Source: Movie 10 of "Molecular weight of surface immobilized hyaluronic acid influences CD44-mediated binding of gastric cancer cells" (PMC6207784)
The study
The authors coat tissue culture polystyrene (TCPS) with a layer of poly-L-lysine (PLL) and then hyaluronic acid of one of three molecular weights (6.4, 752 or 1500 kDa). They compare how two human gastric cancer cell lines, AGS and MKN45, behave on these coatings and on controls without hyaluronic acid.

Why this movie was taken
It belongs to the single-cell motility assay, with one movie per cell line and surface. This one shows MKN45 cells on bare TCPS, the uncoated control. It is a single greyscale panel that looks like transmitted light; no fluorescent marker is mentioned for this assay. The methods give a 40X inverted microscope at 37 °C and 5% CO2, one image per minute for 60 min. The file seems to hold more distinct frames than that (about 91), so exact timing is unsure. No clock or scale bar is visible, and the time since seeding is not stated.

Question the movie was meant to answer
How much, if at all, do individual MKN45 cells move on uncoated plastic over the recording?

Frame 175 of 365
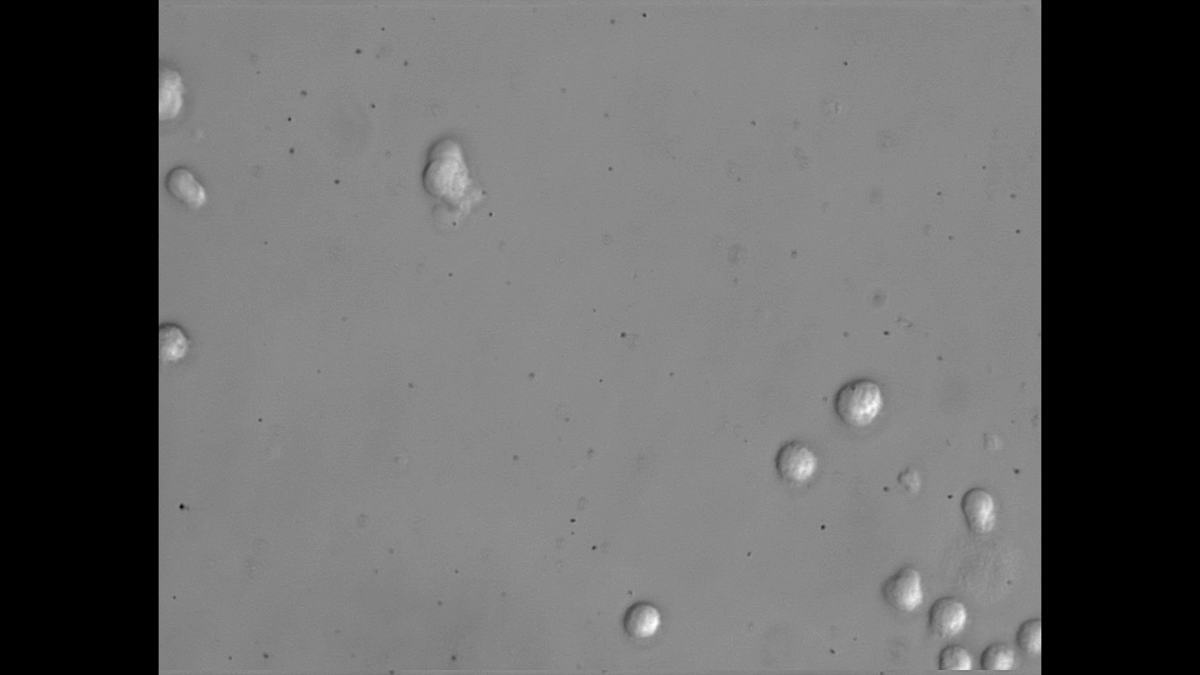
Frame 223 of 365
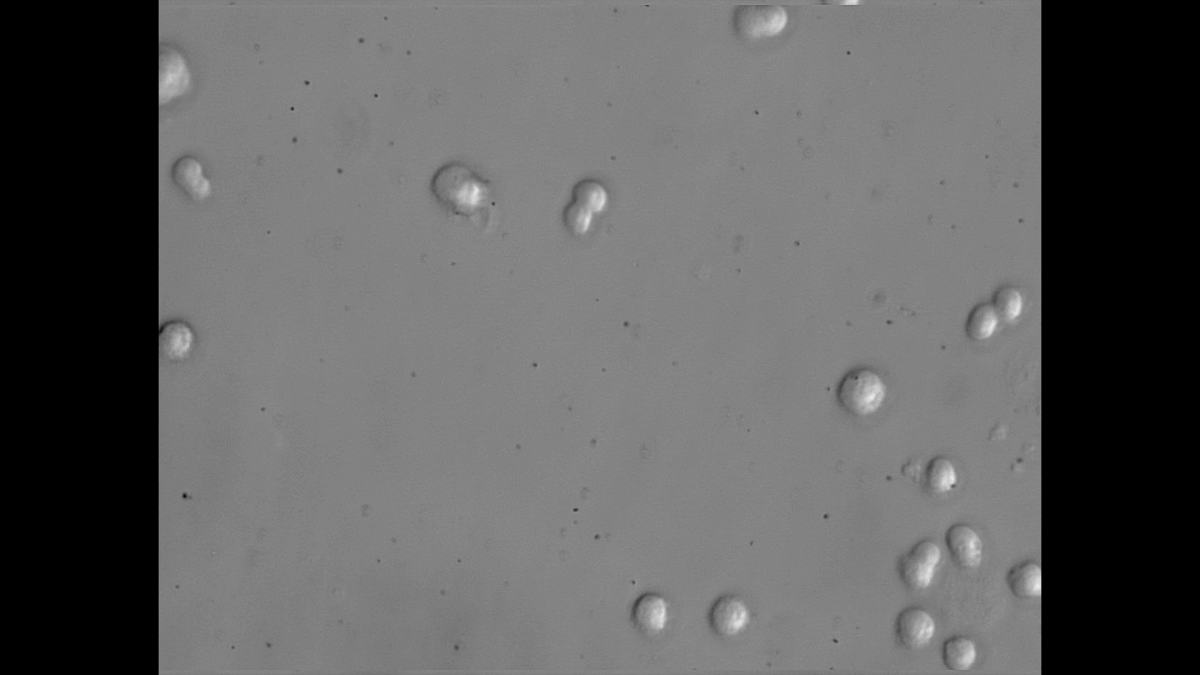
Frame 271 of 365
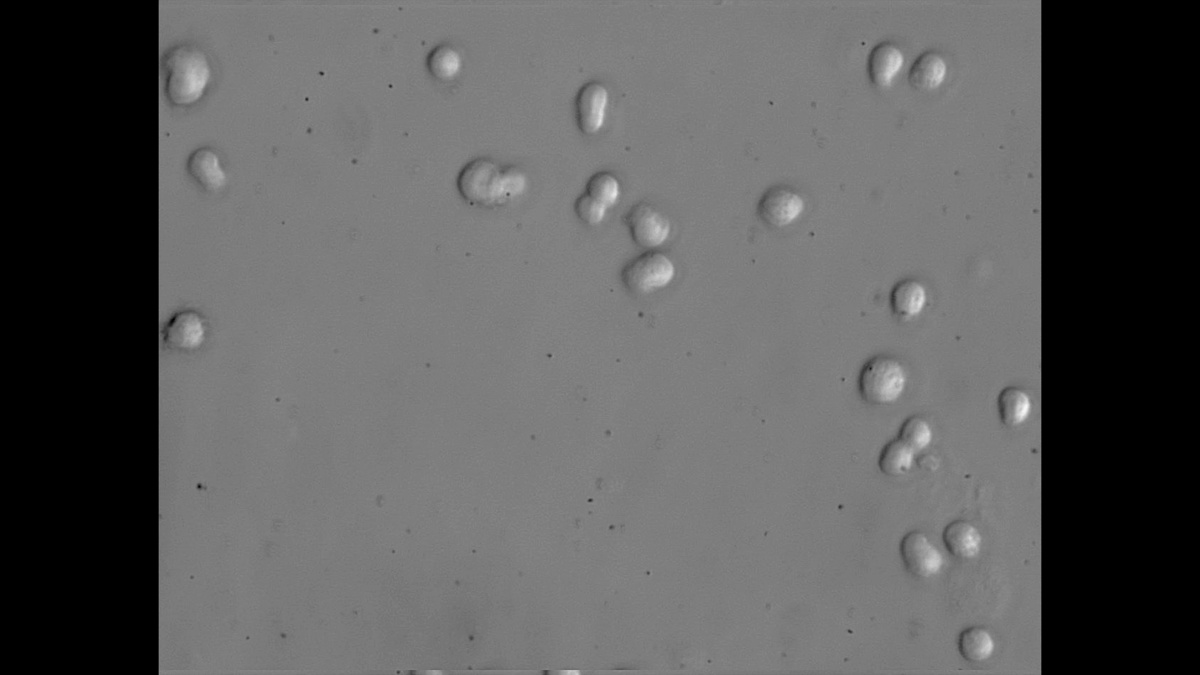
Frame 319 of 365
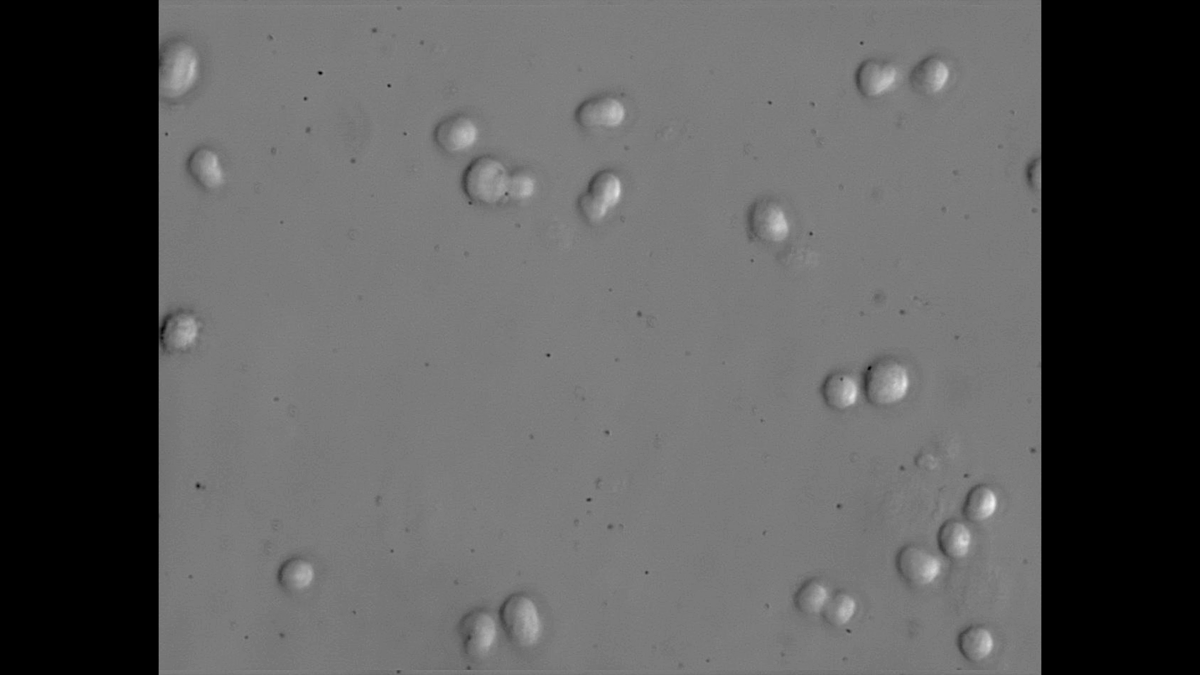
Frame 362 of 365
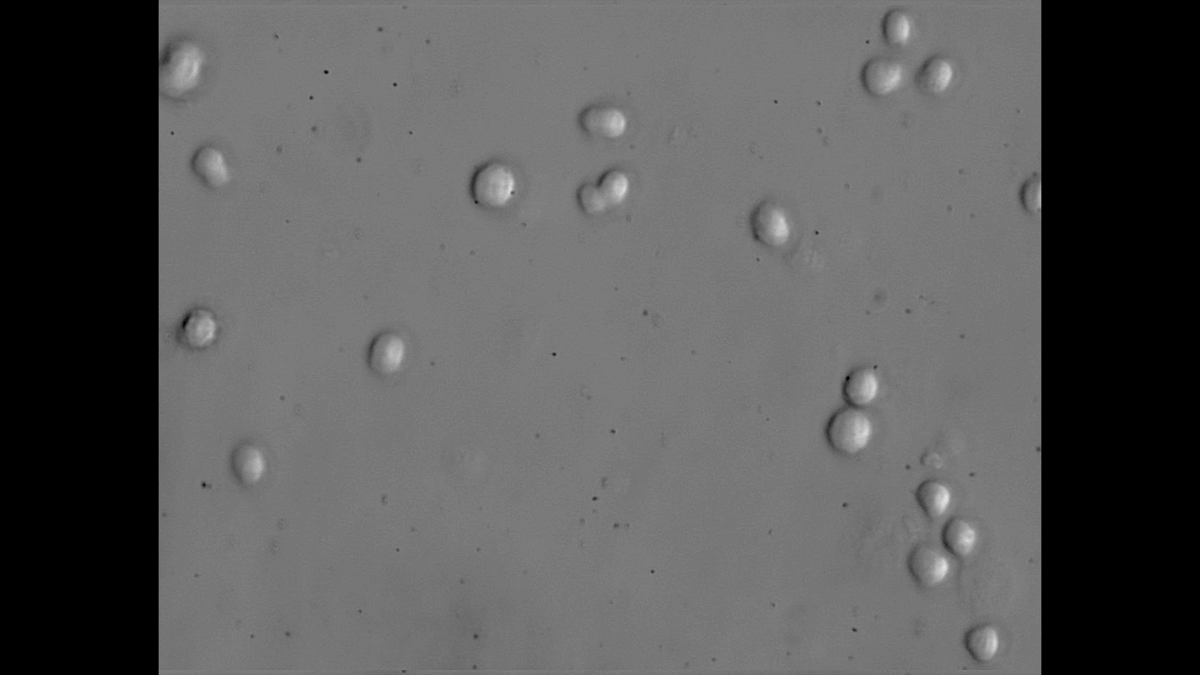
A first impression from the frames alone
Stop-and-go travel appears partly synchronised between distant cells. Seen: the lone round cell and the two large cells touch nothing in common, yet both slow across 289-300 and both speed up across 300-310. The doublet held below the large right-hand cell also starts to move in 300-310. Inference: the pauses that earlier notes attributed partly to catch-and-release bonds may largely record pulsing flow, with bonds deciding only which cells ignore a pulse. This is separate from the late joint release because it concerns cells that were already loose.

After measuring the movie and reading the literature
Shared cell pauses come from repeated movie frames
Distant stomach cancer cells seemed to pause and restart together, but the movie repeats each real picture six times, so unevenly spaced sample frames create most of the rhythm; in the real pictures one cell paused while the nearby pair sped up.

Flow itself could not be measured: the field has no inert beads. What can be tested is whether distant cells really change speed together.

The claim was that loose MKN45 cells on bare plastic, not touching one another, slow and restart together, as if carried by a pulsing current. The file has 365 frames but only 61 different images, each shown six times, which matches one image a minute for an hour. Frames about ten apart cross sometimes one real minute, sometimes two. The 'slow' stretch, 289-300, crosses one; the 'fast' stretch, 300-310, crosses two. Anything moving must seem to slow and then speed up.

In the real images, one of the two named objects slows. The lone cell falls from about 70 pixels a minute to 17, then returns to 76. In the same minute the pair of large cells rises from 38 to 56 (visible). One point favours the reader: a minute later the lone cell, pair and doublet, three of three, all speed up. But two other moving cells slow at that transition.

Over the whole movie, far-apart loose cells change speed in the same direction in 35 of 63 comparisons with one cell kept per touching pair (r = -0.08), close to chance, and a one-minute lag does no better. The same method finds close pairs (r = 0.86, two pairs) and would usually detect an added shared pulse of about 30%. Read at the contact sheet's own frame numbers, the same tracks agree in 19 of 21 comparisons; at twelve-frame spacing, always two images, the agreement disappears. None of three other testable movies shows distant synchrony, although two give only four pairs each. The sixfold repetition is in all four other movies opened.

The rest is ordinary. Late in the movie loose cells share a direction (polar order above 0.9), and the paper's track figure shows several near-parallel paths. I infer passive drift near the plastic, with cells held now and then by their own contacts. The cause of the lone cell's pause is untested and rests on one event. Rolling and arrest under imposed flow are known. A single rise in current around images 49-51 remains possible: median loose speed goes from 41 to 53, but the lone cell hardly changes.

The paper plots total displacement, not pauses. Verdict: one real pause, one real release and one partly shared restart; the repeated synchrony is a sampling artefact, and the pulsing-flow reading built on it is not supported.

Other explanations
(1) Repeated field-wide flow pulses (about 3%): loose steps share a direction (polar order 0.92-0.96, images 37-60), which fits passive drift, but speed changes are not shared (35/63). Pulses shorter than one minute, or well below about 30% in speed, are not excluded. 
(2) A single rise in current around images 49-51 (about 15%, as an addition to aliasing): for it, the pair goes from about 40 to 48-66 px per image, a small right-hand cell moves (9 to 36), the doublet leaves one image later, and median loose speed rises from 41 (images 45-50) to 53 (51-60); against it, the lone cell is no faster after (74-88) than before (67-80), except for one last step of 88, and the right-edge and newly arrived cells slow. 
(3) Uneven acquisition interval or stage jump (<2%): would scale all cells alike; pair rose as lone cell fell, attached cells stayed put. 
(4) Active, coordinated crawling (<2%): round cells moving up to 88 px/min in a common direction; not tested directly.

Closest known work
Nearest opened: PMC6207784 (source): same cells and movie; gives displacement and near-parallel tracks, not timing. 
PMC13299323 (opened, passages): CD44-hyaluronan rolling and arrest of monocytes under imposed shear; same kind of roll-and-arrest, but driven flow and a cell monolayer. 
PMC7013535 (opened, passages): model of catch-bond adhesion in shear flow; stochastic bonds, no synchrony in the passages read. 
PMC4854412 (opened, passages): 48 h videos of MKN45, which alone migrate about a tenth as far as when co-cultured; no flow. 
PMC13115945 (not opened; search opening only): B16 melanoma rolling and arrest under shear. 
Left as new: nothing biological; only the point that repeated frames can fake synchrony in this file, for which one search found no paper.

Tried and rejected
Variance segmentation merged touching cells and was replaced by energy peaks. Lone-pair correlation (n = 8) is too small alone, so loose tracks were pooled. The pooled test first counted touching partners separately; repeated with one per pair, with the same result. A one-image lag was also negative. The AGS TCPS test first ran on 50 unevenly spaced images and was redone on 61, unchanged. Automatic links may err where cells touch; positions in the key window were checked against the images.

